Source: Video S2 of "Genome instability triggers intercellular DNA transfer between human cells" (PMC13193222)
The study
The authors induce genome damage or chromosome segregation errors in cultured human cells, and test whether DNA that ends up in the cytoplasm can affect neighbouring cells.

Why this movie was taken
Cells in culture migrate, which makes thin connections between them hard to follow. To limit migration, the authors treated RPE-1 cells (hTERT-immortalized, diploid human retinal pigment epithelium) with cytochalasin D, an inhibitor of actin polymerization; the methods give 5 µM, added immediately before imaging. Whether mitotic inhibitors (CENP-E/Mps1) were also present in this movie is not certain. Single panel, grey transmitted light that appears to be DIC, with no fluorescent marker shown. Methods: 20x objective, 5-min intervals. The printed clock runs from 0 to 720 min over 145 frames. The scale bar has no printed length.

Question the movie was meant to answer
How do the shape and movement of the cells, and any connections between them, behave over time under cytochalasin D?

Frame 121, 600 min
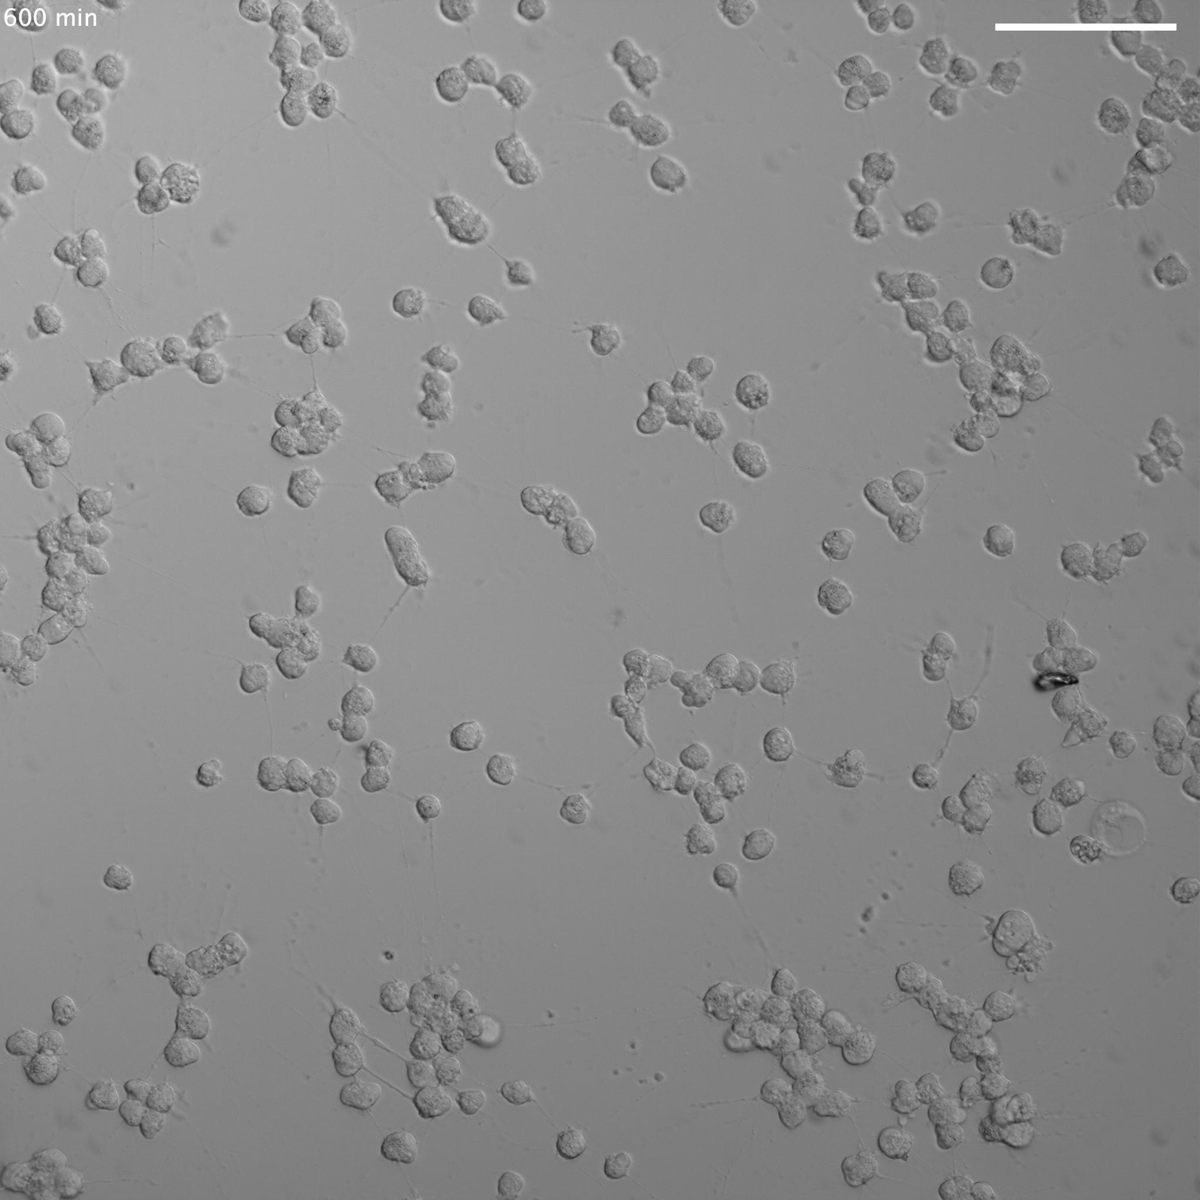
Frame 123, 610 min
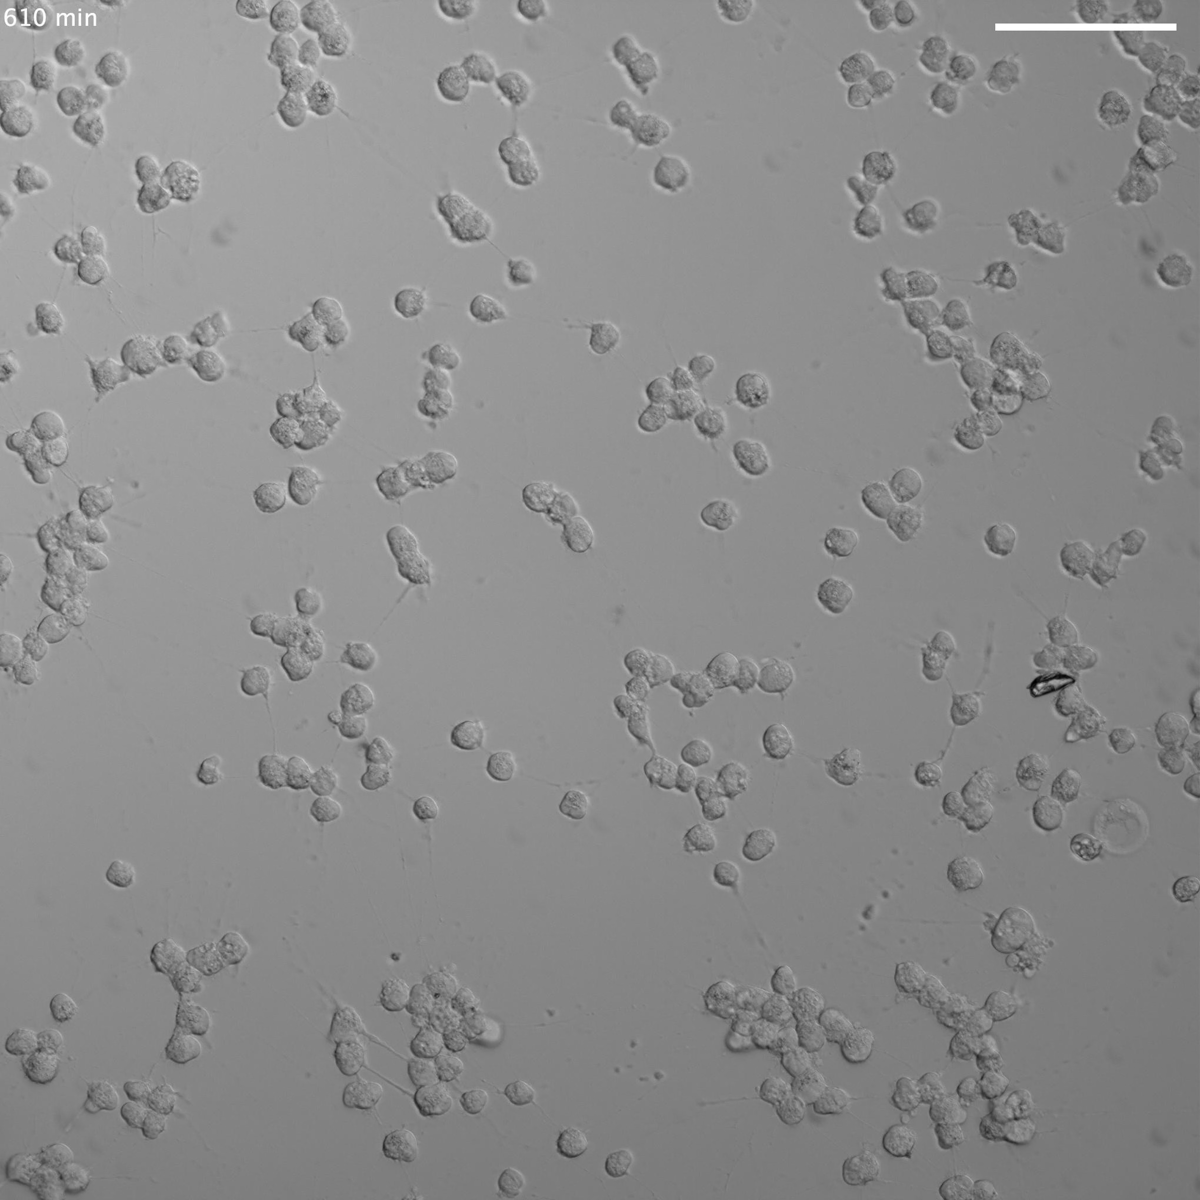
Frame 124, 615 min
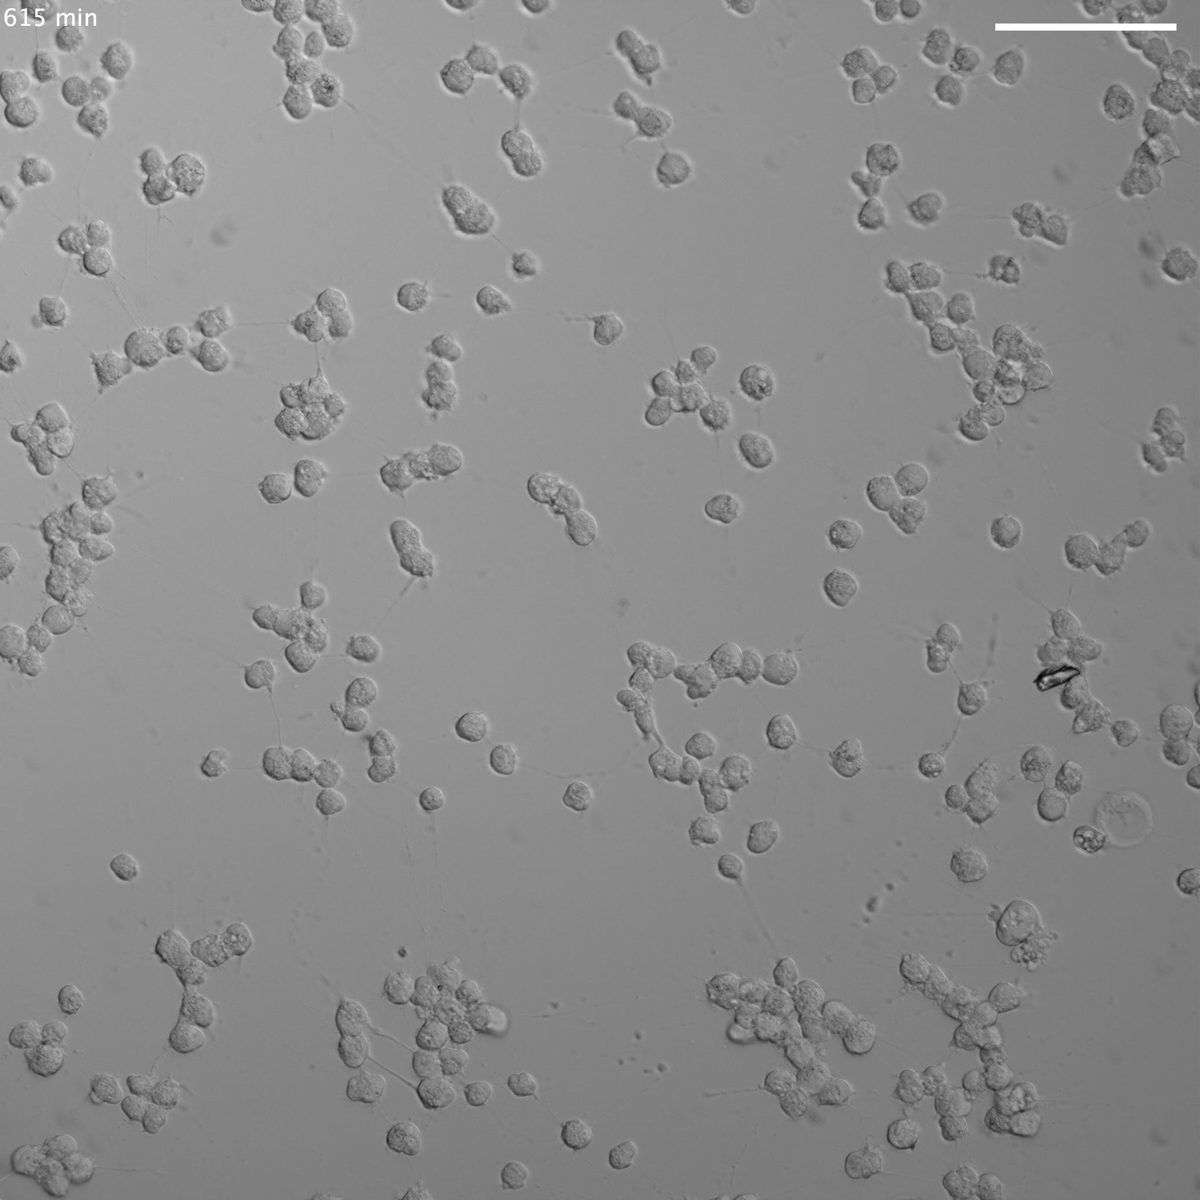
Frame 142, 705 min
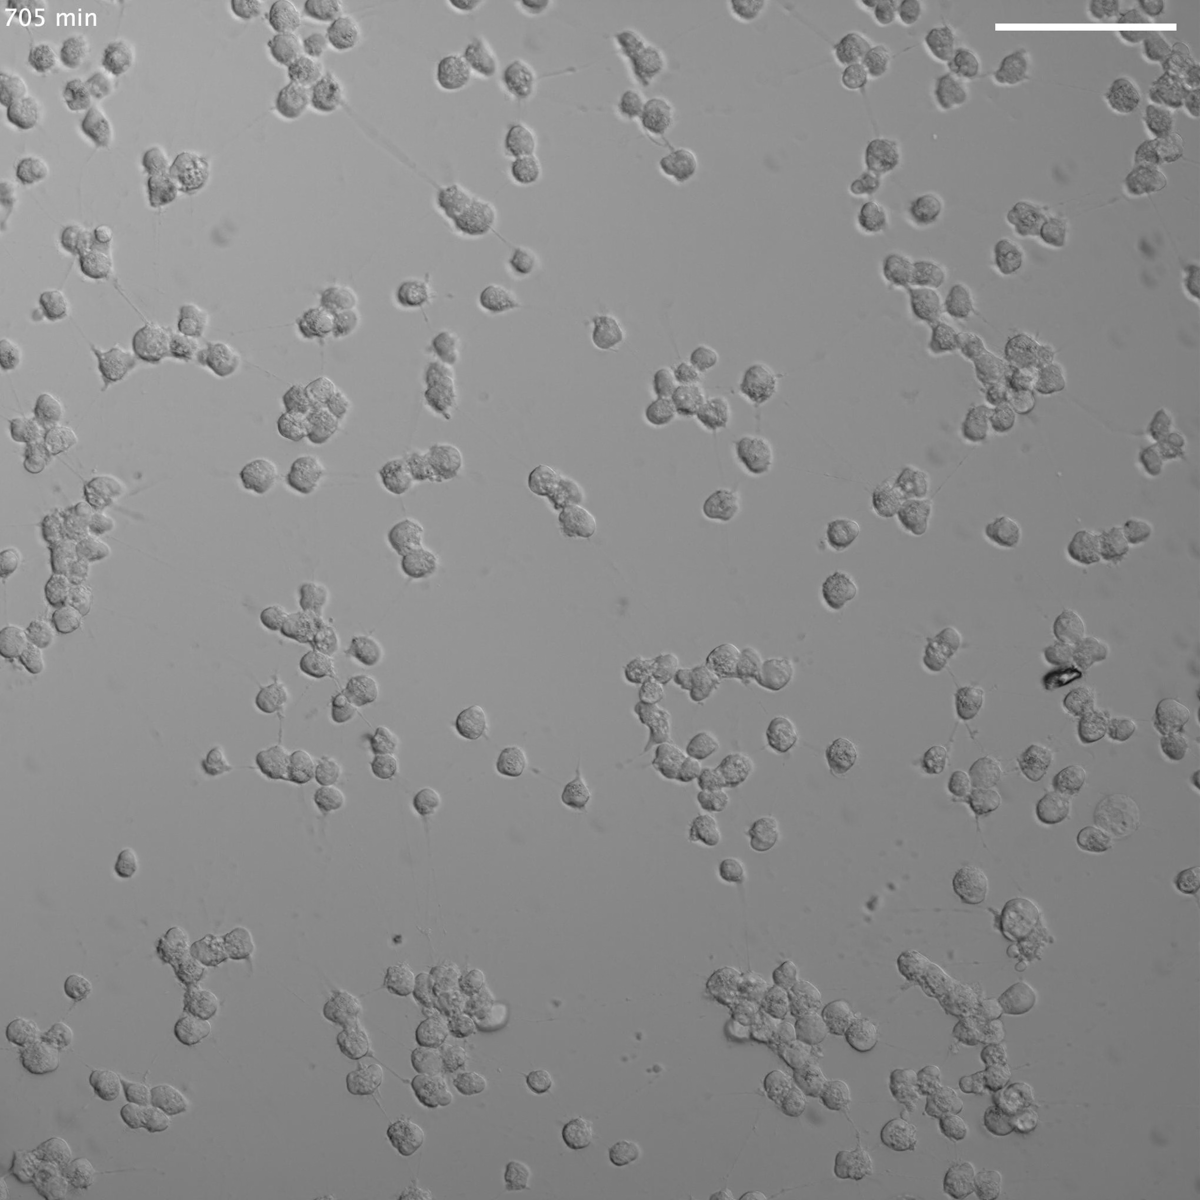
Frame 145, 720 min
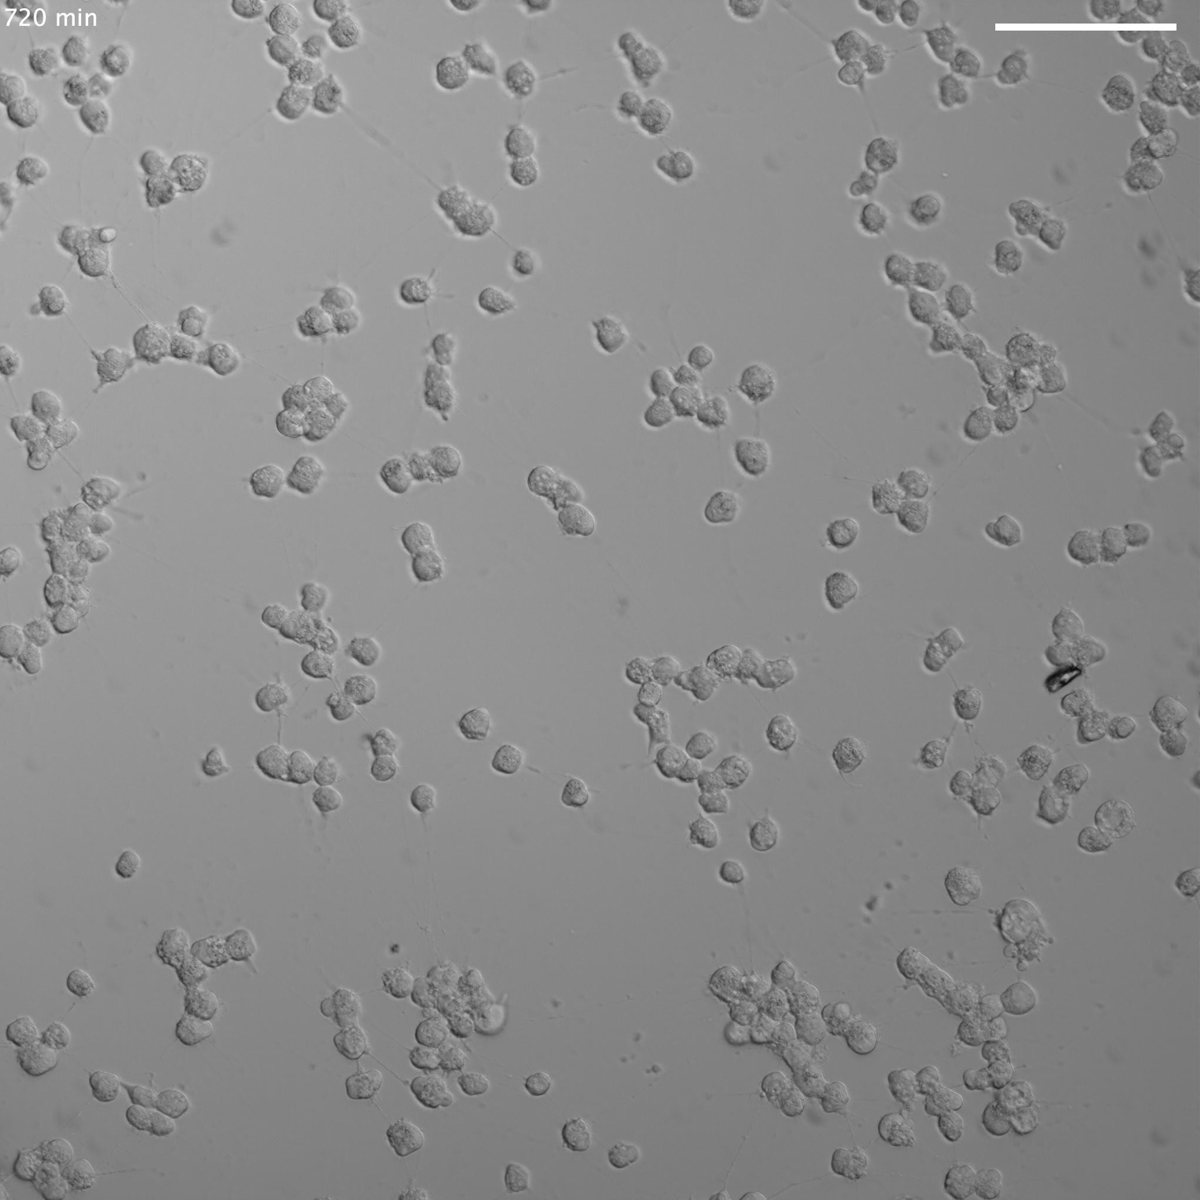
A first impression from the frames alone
Vacuoles merge, the cell balloons, then deflates abruptly while keeping a clear outline. The notes follow granules that become growing vacuoles (about 520-545 min), merge and push a nucleus-like body to the rim. The cell reaches nearly twice its earlier width by about 675 min and loses about a fifth of that width in one interval (690-695 min). It ends near its original width, granular and outlined. Giant vacuoles after actin loss on detachment are described in mammary and other secretory cells [PMC11542918], but non-secretory lines did not make them there, so RPE-1 would be a new case. Sudden emptying of the vacuole to the outside is inferred. A dying, osmotically failing cell is the main alternative.

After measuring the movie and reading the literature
Cell fills with merging vacuoles, balloons, then deflates
In one of roughly 150 human retinal cells whose actin skeleton was blocked, bubbles of fluid merged, the cell swelled to nearly twice its width, lost about half its estimated volume within five minutes, and shrank back towards its starting size over the next 25 minutes; whether it survived is unknown.

What is missing comes first: no death dye, fluid tracer or membrane marker, no matched untreated field, and filming ends 25 min after the event. Cause, mechanism and survival are therefore untested. The event is one cell of roughly 140-160.

RPE-1 cells in cytochalasin D round up and stay tied by thin threads. One near the right edge becomes granular on one side between about 300 and 500 min, earlier than the first reader noted. Clear vacuoles open at 510-550 min, separated by septa, and merge until one clear space fills most of the cell. A nucleus with a dark nucleolus then lies against the lower rim, within the same outline. This makes a surface bleb very unlikely.

The cell widens from about 36 to 64 pixels by hand-placed circles. Between 690 and 695 min it drops from about 63 to 51, then shrinks to about 39 by 720 min. For a sphere that is a 5.6-fold volume rise and a 47% loss in one interval. One automatic fit agrees around and after the drop. A cruder one, which catches halo and neighbours, shows the drop but a rise of only about 1.6-fold and little later shrinkage. The abrupt drop is firm; the volumes are approximate. No stage jump coincides with it.

Since the whole cell lost volume, fluid left it; whether by vacuole fusion with the surface or through a tear cannot be told. The outline and nucleus remain, and texture rises from 2.9 to 6.8, but not to the earlier 11-13. That leans only slightly towards an intact or resealed cell over a condensing dead one. A methuosis-like failure is nearly as likely.

The touching neighbour forms vacuoles that merge and fade without ballooning. Its granularity rose before contact, so transmission is not supported. I found no other ballooning cell in the frames surveyed. Other movies do not test it: Video S3 is a crop of this film.

The paper reports constriction, immobility and toxicity, not vacuoles. The nearest result is the giant unilocular vacuole of actin-disrupted, suspended secretory-tissue cells, which reversed gradually after washout and reattachment. Expulsion of giant vacuoles to cut cell volume is described under osmotic stress. The kind is known. What remains new is a single RPE-1 case with abrupt deflation and no washout shown: a lead for dextran, a membrane marker, a death dye and longer filming.

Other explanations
1. Dying, osmotically failing cell (methuosis or oncosis-like) with membrane rupture at 690-695 min. For: extreme swelling, pale nucleus and cytoplasm, abrupt collapse, only partial texture recovery, drug toxicity noted by the authors. Against: outline and nucleus persist, texture rises, granules reappear; but post-lysis condensation could mimic this. About 42%.
2. Plasma-membrane bleb. Against: several septated compartments, cytoplasmic rim and nucleus within one contour. About 4%.
3. Vacuole burst only into the cytosol. Does not alone explain loss of cell volume. About 3%, unless fast water loss followed.
4. Entosis or fusion. No inner cell; two outlines stay separate. About 1%.
5. Focus, stage jump or splice. Rejected for the drop: jump is at frame 124, not 140.
6. Contact-triggered vacuolation of the neighbour (separate question). 1 pair; granularity rose before contact, noisy controls: not supported.

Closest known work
Nearest, opened: PMC11542918. Giant unilocular vacuoles by macropinocytosis-like uptake and fusion after latrunculin B or cytochalasin D in suspended mammary and other secretory-tissue cells. Same: actin loss, small vacuoles merging into one over hours. Differs: other-tissue lines did not form them in suspension with latrunculin B (RPE-1 is listed in Methods, but I could not see the panel naming the negatives); adherent MCF-10A did not; cytochalasin D was 0.5 uM; reversal was gradual breakup after washout and reattachment. 
PMC8261248 (opened in passages): review describing giant endolysosomal vacuoles as a cell 'bladder', exocytosed to lower volume (Li et al. 2020, not opened), and exocytosis of large endosomes. Same logic as emptying; osmotic trigger. 
Abstracts only: PMC6023832 (acinar vacuoles rupture or exocytose), PMC3118192 and PMC4329815 (methuosis).
Left as new: one RPE-1 cell, tethered rather than suspended, with abrupt deflation and no washout shown.

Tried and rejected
Outermost-edge circle fit: noisy, control cells varied 20-27%; it still shows the abrupt drop but not the later shrinkage. Other suspected vacuolated cells: top-right round cell with a plate-like dark band (possibly mitotic); left cluster, raised out-of-focus cell; large lower-right cell and a doublet with small vacuoles, no ballooning or collapse. The search for others used whole fields at frames 60, 110, 145 and four quadrants at 118, not every frame, so brief events could be missed. Contact-triggered vacuolation: not supported. Video S3 as replicate: rejected, same field.

